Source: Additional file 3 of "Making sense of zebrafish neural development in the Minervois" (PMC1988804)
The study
The report summarises talks on zebrafish neural development. One topic is the posterior lateral line primordium, a group of cells that, in normal embryos, arises next to the otic vesicle, moves to the tip of the tail and leaves behind small groups of cells that each form a sense organ, a neuromast. The talk asked how such a group of cells moves together.

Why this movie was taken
It shows the primordium in a living cxcr4b mutant embryo. The gene encodes CXCR4, a receptor for the chemokine SDF1, which is present as a stripe. Companion movies show the primordium in a claudin-GFP line and in a cxcr7 morphant (CXCR7 is another SDF1 receptor). Green is a GFP reporter for lateral line cells, probably the same claudin-GFP line, although this caption does not say so; in the frames it outlines the cells. Single panel, 52 frames; no clock or scale bar is visible in the frames supplied, and frame interval, age and orientation are not given.

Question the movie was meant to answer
How do the primordium and its cells behave over time in an embryo mutant for cxcr4b?

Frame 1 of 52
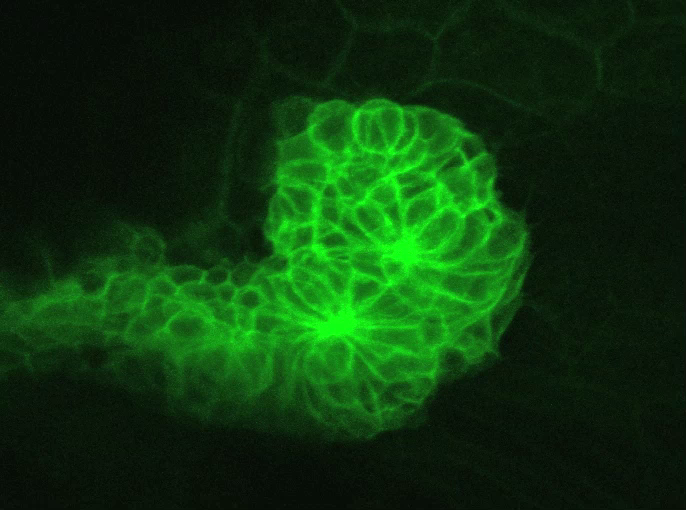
The lateral line primordium is a cohesive epithelial cluster of what are typically 100-150 cells. In normal embryos it travels under the skin along a stripe of SDF1. Other work indicates that Cxcr4b, present along the group, lets its cells read SDF1, while Cxcr7, confined to the rear, removes the ligand and so creates a local gradient that keeps the group moving one way [PMC7688310]. When Cxcr4b is knocked down, Cxcr7 spreads to every cell and the stalled group usually rounds up [PMC1847803], so this mutant probably lacks the polarity of the system as well as its reader. Behind the front, FGF signalling gathers cells into rosettes, each a future neuromast, with their narrowed apices meeting at a centre. The movie tests what the cells can still do, singly and together, when guidance is impaired.

Here the primordium is a broad, rounded, bent mass rather than the tapered, elongated group of the companion normal embryo, and it remains joined to a narrower strand of labelled cells. Its epithelial organisation persists: in two places, elongated cells converge on intense membrane-reporter foci, probably the constricted apices of two rosettes. Rosette assembly therefore seems not to require normal Cxcr4b guidance. Rounded cells bulge from one margin, some perhaps preparing to divide, and fine projections at another edge suggest that cells still probe their surroundings. Whether the cluster is stalled, turning or wandering cannot be judged from one frame.

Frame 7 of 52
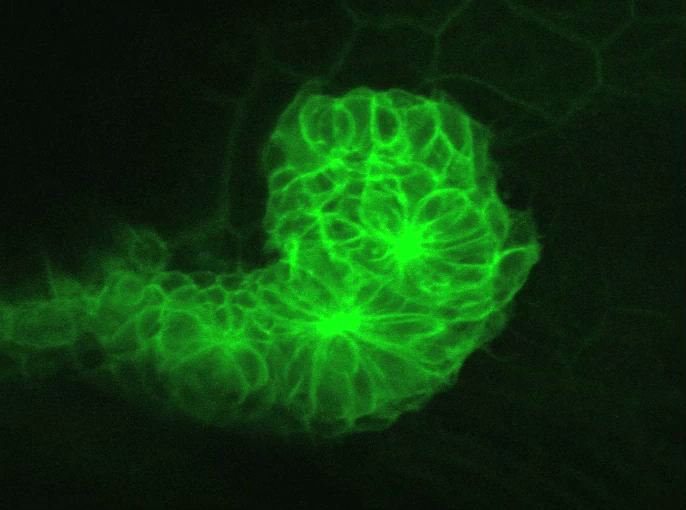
The mutant primordium is active but goes almost nowhere. Both rosette centres hold nearly the same positions relative to the surrounding skin cell outlines, while the margin keeps changing: cells at the outer bend draw out into a pointed, spiky edge, and the upper lobe spreads slightly. Its cells can therefore still protrude. What they probably lack is a shared direction, since without Cxcr4b the SDF1 stripe cannot align their pulling.

Proliferation appears to continue. One of two large rounded cells at the lobe's margin gives way to two smaller cells side by side, most likely a division, though a neighbour rising into focus could look similar. The other later shows a partition, perhaps dividing too.

Epithelial order is maintained or improving. More elongated cells now point toward the upper rosette's focus, and a fainter convergence in the connecting strand may be a third rosette, although focus may contribute. This strengthens the view that rosette assembly does not need Cxcr4b-guided migration.

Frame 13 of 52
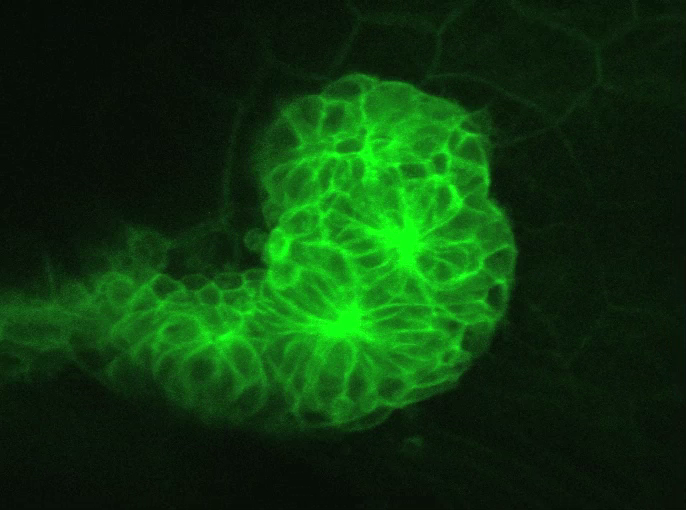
The mutant primordium's protrusions still fail to become travel. Cells at the outer bend hold their point until about frame 9, then withdraw it steadily, leaving a smooth, rounded margin by frame 13. Meanwhile the upper lobe bulges slightly toward its tip, and the two main rosette centres stay nearly fixed relative to the overlying skin. A lead that forms and collapses fits cells that can extend but lack a sustained directional bias, probably because Cxcr4b is not reading the SDF1 stripe.

Epithelial patterning carries on. In the upper lobe, membranes draw together from about frame 10 into a small new focus, perhaps the start of another rosette, though still weaker than its neighbours. The connecting strand's suspected third rosette is now more convincing, with curved cells arranged around its focus.

At the inner notch, the cluster appears to shed material. A small round body bulges from the lobe's margin at frames 9-10 and sits just outside it by frame 12; similar compact bodies lay within that margin at frames 2-5, so the process probably began earlier. Another small ring appears at the lower margin at frame 11. They may be fragments of dying, extruded cells or large blebs, but the frames cannot establish death.

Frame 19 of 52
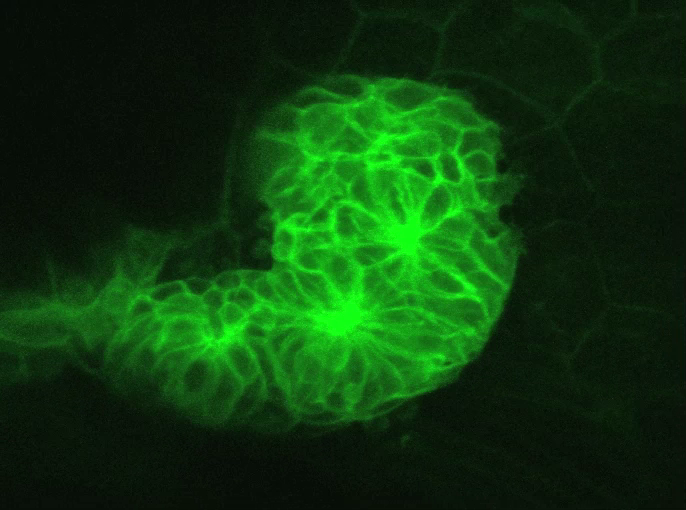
The mutant primordium keeps remodelling its edges without travelling. Cells across the upper lobe push out small points around frames 14-15; those at its tip then flatten along the margin, and by frames 18-19 a ragged, protruding patch has appeared on the lobe's outer side. The outer bend meanwhile stays rounded, and the two main rosette centres barely shift. Protrusive activity thus moves around the perimeter instead of settling into one front, as expected if cells are motile but poorly guided.

Rosette cells also rearrange around stable centres. A rounded cell beside the upper focus, visible through frame 16, gives way to slender radial cells, perhaps through division or neighbour exchange, though a change of focal plane could contribute. The strand's third rosette remains organised, with a clearer boundary from its neighbour. The upper lobe's candidate focus, however, has not tightened: its membranes now form an irregular band, weakening my earlier suggestion of a new rosette.

Small bodies appear at two margins. Those at the inner notch persist, and at the lower margin a compact, intense body at frame 15 is followed by a stub projecting from the edge at frame 17 and a rounded, strongly labelled body there at frame 18. Cell fragments or blebs are likely, but their fate is still unclear.

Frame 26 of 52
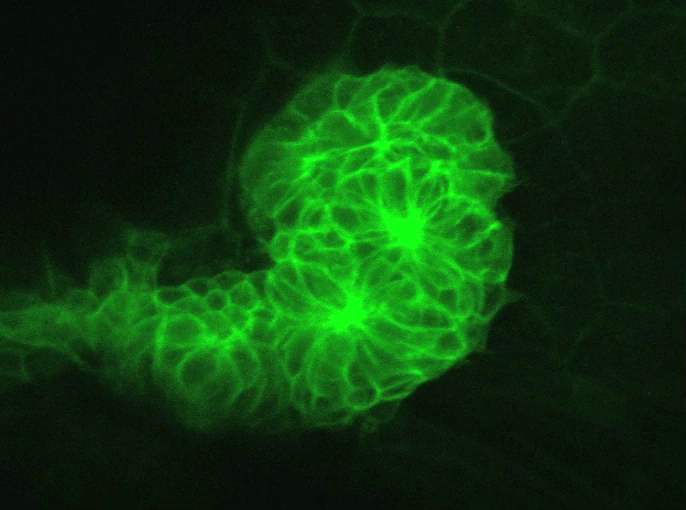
The upper lobe is reorganising, with its tip cells lining up side by side around a shared contact. Around frames 23-24 its membranes draw into oblique streaks, and by frames 25-26 elongated cells along the tip fan out from a compact focus. The arrangement is one-sided and the focus much weaker than the two established ones, and a similar focus at frames 10-13 dispersed, so this may be an early rosette but could equally be a passing alignment or a shift in focal plane.

The lobe also rounds up and swells toward the inner notch, while the outer bend loses its smooth edge, pulls in slightly and sends out spikes. From about frame 22, cells through much of the lobe begin to drift the same way, from the outer bend toward the lobe tip and over to the inner side, turning by only about half a degree per frame. Before this no steady turning was apparent, so some coordination between neighbours may be emerging without any travel of the group. The established rosettes still shift little relative to the skin.

At the notch, the body outside the margin grows faint and ragged by frames 22-24 and is no longer distinct by frame 26, whether broken down, covered or out of focus.

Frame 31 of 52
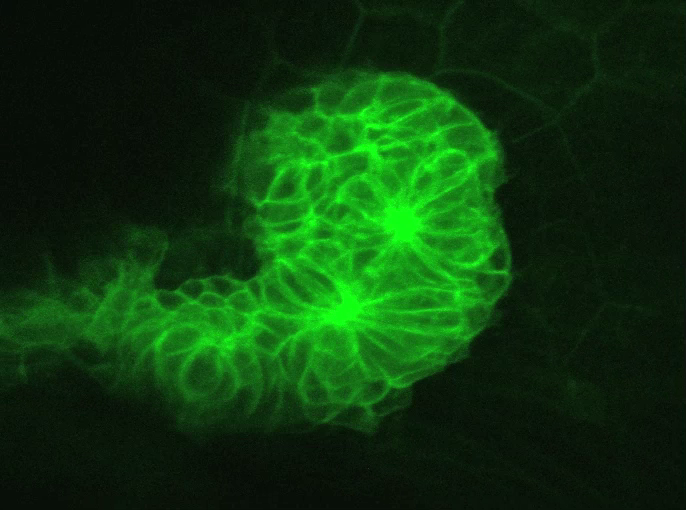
The mutant primordium is starting to circulate. Relative to the skin, cells near the margin slide from the outer bend toward the lobe tip and over toward the inner side, by about one degree per frame, while cells nearer the centre of the lobe lag at about a fifth of that. Motility is therefore not only present but shared between neighbours; what is probably missing is Cxcr4b guidance that would turn it into forward travel.

This sliding may explain the upper lobe. Its fan breaks up from about frame 28 into slanting cells and an irregular chain of bright contacts, as expected if the tip cells are sheared past those beneath, so an early rosette there is again uncertain.

The two established rosettes become more regular meanwhile. Between the lower focus and the outer bend, jumbled outlines give way by frames 29-31 to long, nearly parallel cells that reach almost to the margin, and around the upper focus more cells point inward as elongated loops. Cells are probably lengthening around stable, constricted apices, although a change in focal plane could expose more of their length.

Protrusions remain short-lived: points on the lobe's outer side and tip peak around frames 27-29, then retract, while its inner side turns ragged and the lower margin holds a small point. The outline makes no net advance.

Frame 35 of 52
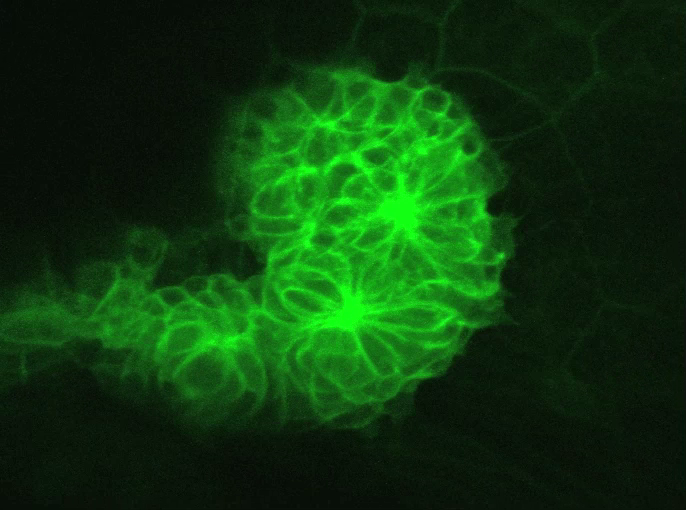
The mutant primordium's lobe now turns almost as one body: inner and outer cells move round together at about 1.6-1.8 degrees per frame, from the outer bend over the lobe tip and down the inner side, while the outline stays in place against the skin. The companion normal primordium does the opposite, with its cells carried tailward together and no detectable turning. The mutant cells therefore pull together, but around a circle. The likely reason is that, without Cxcr4b reading SDF1, no edge is fixed as the front, so cohesive motion closes on itself.

Protrusion rises along the outer side at the same time. That margin is fairly smooth at frame 31, broadens into thin, sheet-like edges by frames 32-33, and by frame 35 is broken into spikes separated by notches, while the small point on the lower margin retracts. Several neighbouring cells are thus probing at once, and such protrusions could help to drive the turning, though the frames do not show which cells exert force.

Both established rosettes hold together as they are carried round; the upper focus moves clearly toward the lobe tip, the lower one little. In the upper lobe, slanting cells give way to rounder, polygonal ones, with a few small rounded profiles near the margin by frame 35. These could reflect neighbour exchange, division or a change of focal plane, and the weak node there is not a stable rosette.

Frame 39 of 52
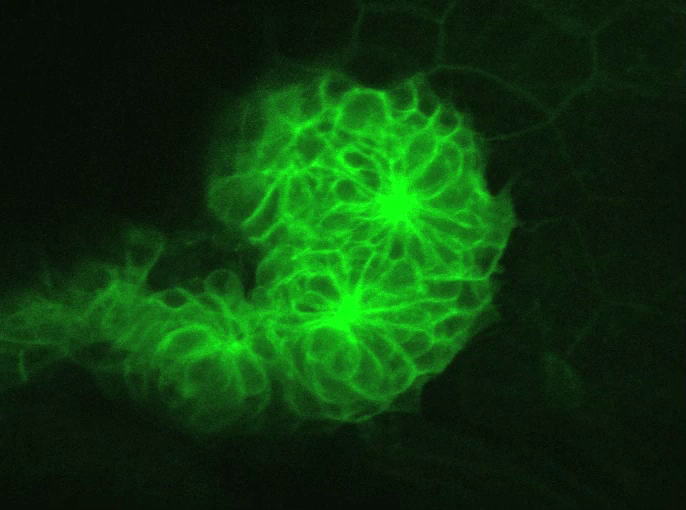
The mutant primordium's lobe keeps circulating at about 1.4 degrees per frame without advancing. The outer side's separate spikes merge into one broad protrusion that projects outward at frames 37-38 and by frame 39 hooks toward the lobe tip, the way the cells are moving, while the lobe's inner side bulges on the far side of the turn. The two edges thus belong to one rotation rather than to opposed attempts to leave, which fits cells that coordinate with each other but lack a Cxcr4b-set forward direction.

The upper rosette realigns cells on the side facing the lobe tip. At frame 35 small, irregular profiles crowded that side; from frame 37 long, broad cells run from the focus toward the margin, making the rosette more nearly radial. The cells are probably elongating around a constricted apex as the rosette is carried round, though rotation may bring different cells into view and a shift in focal plane, suggested by blurring in the inner lobe and strand, could contribute.

At the lobe tip, a large cell with angular borders at frames 37-38 is rounder by frame 39. It may be entering mitosis, but no division is visible yet. Another rounded profile now sits beneath the lower focus, and a rounded cell rises from the strand's edge facing the notch.

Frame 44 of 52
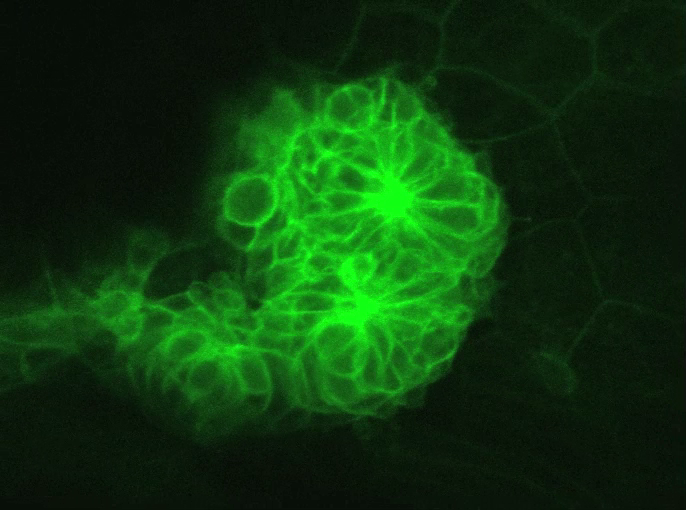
The mutant primordium goes on turning without travelling, at a little over one degree per frame, and two of its edge cells round up as if for mitosis. The large tip cell becomes nearly circular by frame 40. A line crosses it at frames 41-43, but through frame 44 it stays one round cell of about the same width, so the line was probably an overlapping neighbour rather than a new division wall. On the lobe's inner side, a broad bulging cell becomes a nearly perfect sphere from frames 42-43, as expected of mitotic rounding. Neither has divided, so proliferation is likely but not yet shown here.

The upper rosette becomes more completely radial, with broad cells now reaching from its focus to the outer margin. The hooked protrusion there persists through about frame 42, then is drawn into a rounded edge, so again a local lead does not become migration.

Some cells may be lost meanwhile. On the strand's edge facing the notch, the rounded cell breaks up into small, irregular profiles by frames 42-44, which looks like blebbing or fragmentation, though death is not established. A compact, intense body lies between the rosettes, toward the notch, at frames 40-41, then fades; another, with a small ring against it, appears beside the lower focus by frame 44. These could be cell fragments or concentrated junctional membrane. The third rosette's focus is less distinct, perhaps from a focal shift.

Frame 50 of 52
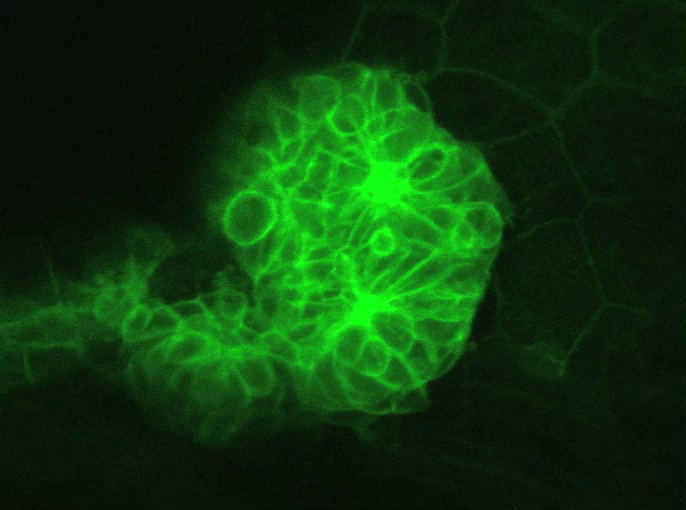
The mutant primordium turns a further seven or eight degrees without travelling. The upper focus is carried toward the lobe tip and inner side, the foci move slightly apart, and cells on the lobe's inner side descend toward the notch, while slender cells between the lower focus and the outer margin lengthen into an ordered array. Apical constriction and radial packing therefore survive sustained circulation, and the outer margin smooths, again without Cxcr4b-guided advance.

Proliferation continues. The tip cell, round since about frame 40, is still single at frame 47 and is replaced by two adjoining round cells at frame 48, the clearest division so far. Beneath the lower focus, a large rounded cell is replaced by smaller ones between frames 47 and 50, which also fits division, though overlapping cells could contribute. The spherical cell on the inner side is still undivided at frame 50; the tip cell waited about eight frames between rounding and dividing, so this delay is not unusual and mitosis remains the best reading.

The small ring seen beside the lower focus at frame 44 can probably be followed, blurred at frame 46, to a place midway between the rosettes, where it sharpens at frame 50. About half the width of a rounded cell, it may be a cell fragment or tiny lumen. Small round profiles also persist at the notch and farther back along the strand, as if cells there were blebbing or breaking up.

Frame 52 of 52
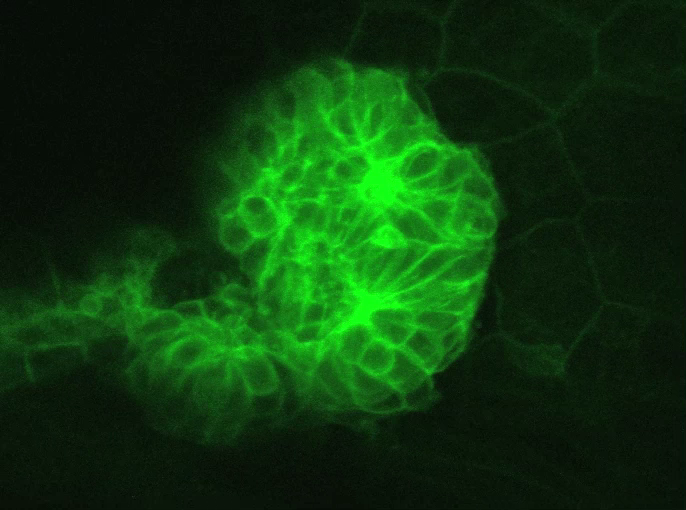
The spherical cell on the lobe's inner side divides. The single large sphere at frame 50 gives way at frame 51 to two adjoining rounded cells, each roughly three-quarters as wide, and both are still there at frame 52. They are close to the size expected from halving one cell, and division comes about eight frames after rounding, much as it did for the tip cell, so mitosis in this stalled group seems to run on a consistent schedule.

At the lobe tip, rounded profiles are replaced by slender cells converging on a point beside the upper rosette. They may be elongating and rejoining its radial epithelium, but the blurred inner lobe suggests that focus also shifted. The small ring between the rosettes distorts, then becomes a compact, angular body, as a squeezed fragment or collapsing lumen might.

Turning continues at about one degree per frame, and both rosettes are carried with it. Since frame 26 the lobe has rotated by about 30 degrees while its outline stayed in place. The movie thus ends with a mutant primordium that protrudes, divides, maintains rosettes and moves its cells together, yet makes no sustained advance. That is consistent with losing Cxcr4b-dependent forward direction rather than motility, cohesion or epithelial organisation.

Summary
The lateral line primordium is a migrating epithelium. In normal embryos, Cxcr4b lets its cells read SDF1, Cxcr7 at the rear removes the ligand, and cells behind the front form rosettes that become neuromasts. Here the mutant primordium stays bent and attached to its strand for all 52 frames, and the lobe's centre shifts by less than a third of a rounded cell's width relative to the skin. Its behaviour changes partway. Until about frame 21, edge cells protrude and withdraw at different sites, as at the outer bend (furthest at frames 5-9, withdrawn by 13), with no steady turning. From about frame 22 the cells begin to drift together, and from frame 31 the lobe circulates almost as one body, from the outer bend over the lobe tip and down the inner side. It turns about 30 degrees between frames 26 and 52, moving edge cells roughly one and a half rounded-cell widths. Two rosettes persist throughout, and the upper one becomes more radial by frame 44. A third, in the strand, is convincing from about frame 13. Cells divide: at the tip at frame 4 and again at frame 48, and on the inner side at frame 51. Small bodies at the notch, lower margin and strand suggest that some cells bleb or break up.

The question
The movie answers much of this. The mutant primordium remains cohesive and active but makes no sustained advance. Its cells protrude (frames 5-9, 18-19, 35-42), divide (frames 4, 48, 51), maintain rosettes (all frames) and, from about frame 28, move together in a circle. In the companion normal claudin-GFP movie, the cells move tailward together with no detectable turning. So the defect fits loss of a fixed forward direction more than loss of motility, cohesion or epithelial order. It does not prove the cause: SDF1 and Cxcr7 are not visible, the normal embryo is not a matched sibling, and one embryo cannot show typical behaviour. With no time or length scale, absolute speeds are unavailable, and changing focus hides most individual cell paths.

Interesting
1. The lobe rotates at about 1.2 degrees per frame on average after frame 26, peaking near 1.8 at frames 32-35, and the line joining the two main foci swings by about 35 degrees over the movie. Outer cells start first (frames 26-31) and inner cells then join. I am confident of the rotation, unsure of the cause: other work finds Cxcr7 in every cell of stalled primordia lacking Cxcr4b [PMC1847803], so no end may be marked as front. Nuclear tracking in 3D, plus mosaic wild-type cells at the edge, would test whether a guided front stops it.

2. Rosettes become more ordered while stalled, but the upper lobe's candidate focus forms and disperses (frames 10-19, 25-28). Rosette maintenance may be separable from travel, whereas adding a new one may not be. I am moderately sure of the first part only. Neuromast markers, and FGF inhibition in mutants, would test whether these become organs and by what signal.

3. A small ring beside the lower focus (frame 44) probably moves to lie between the foci and becomes a compact body (frames 50-52), while bodies are shed at the notch (frames 9-12) and a strand cell breaks up (frames 42-44). Fragments of dying cells could link these; a tiny lumen is possible for the ring. I am unsure. Z-stacks with apical junction, lumen and cell-death markers would distinguish them.

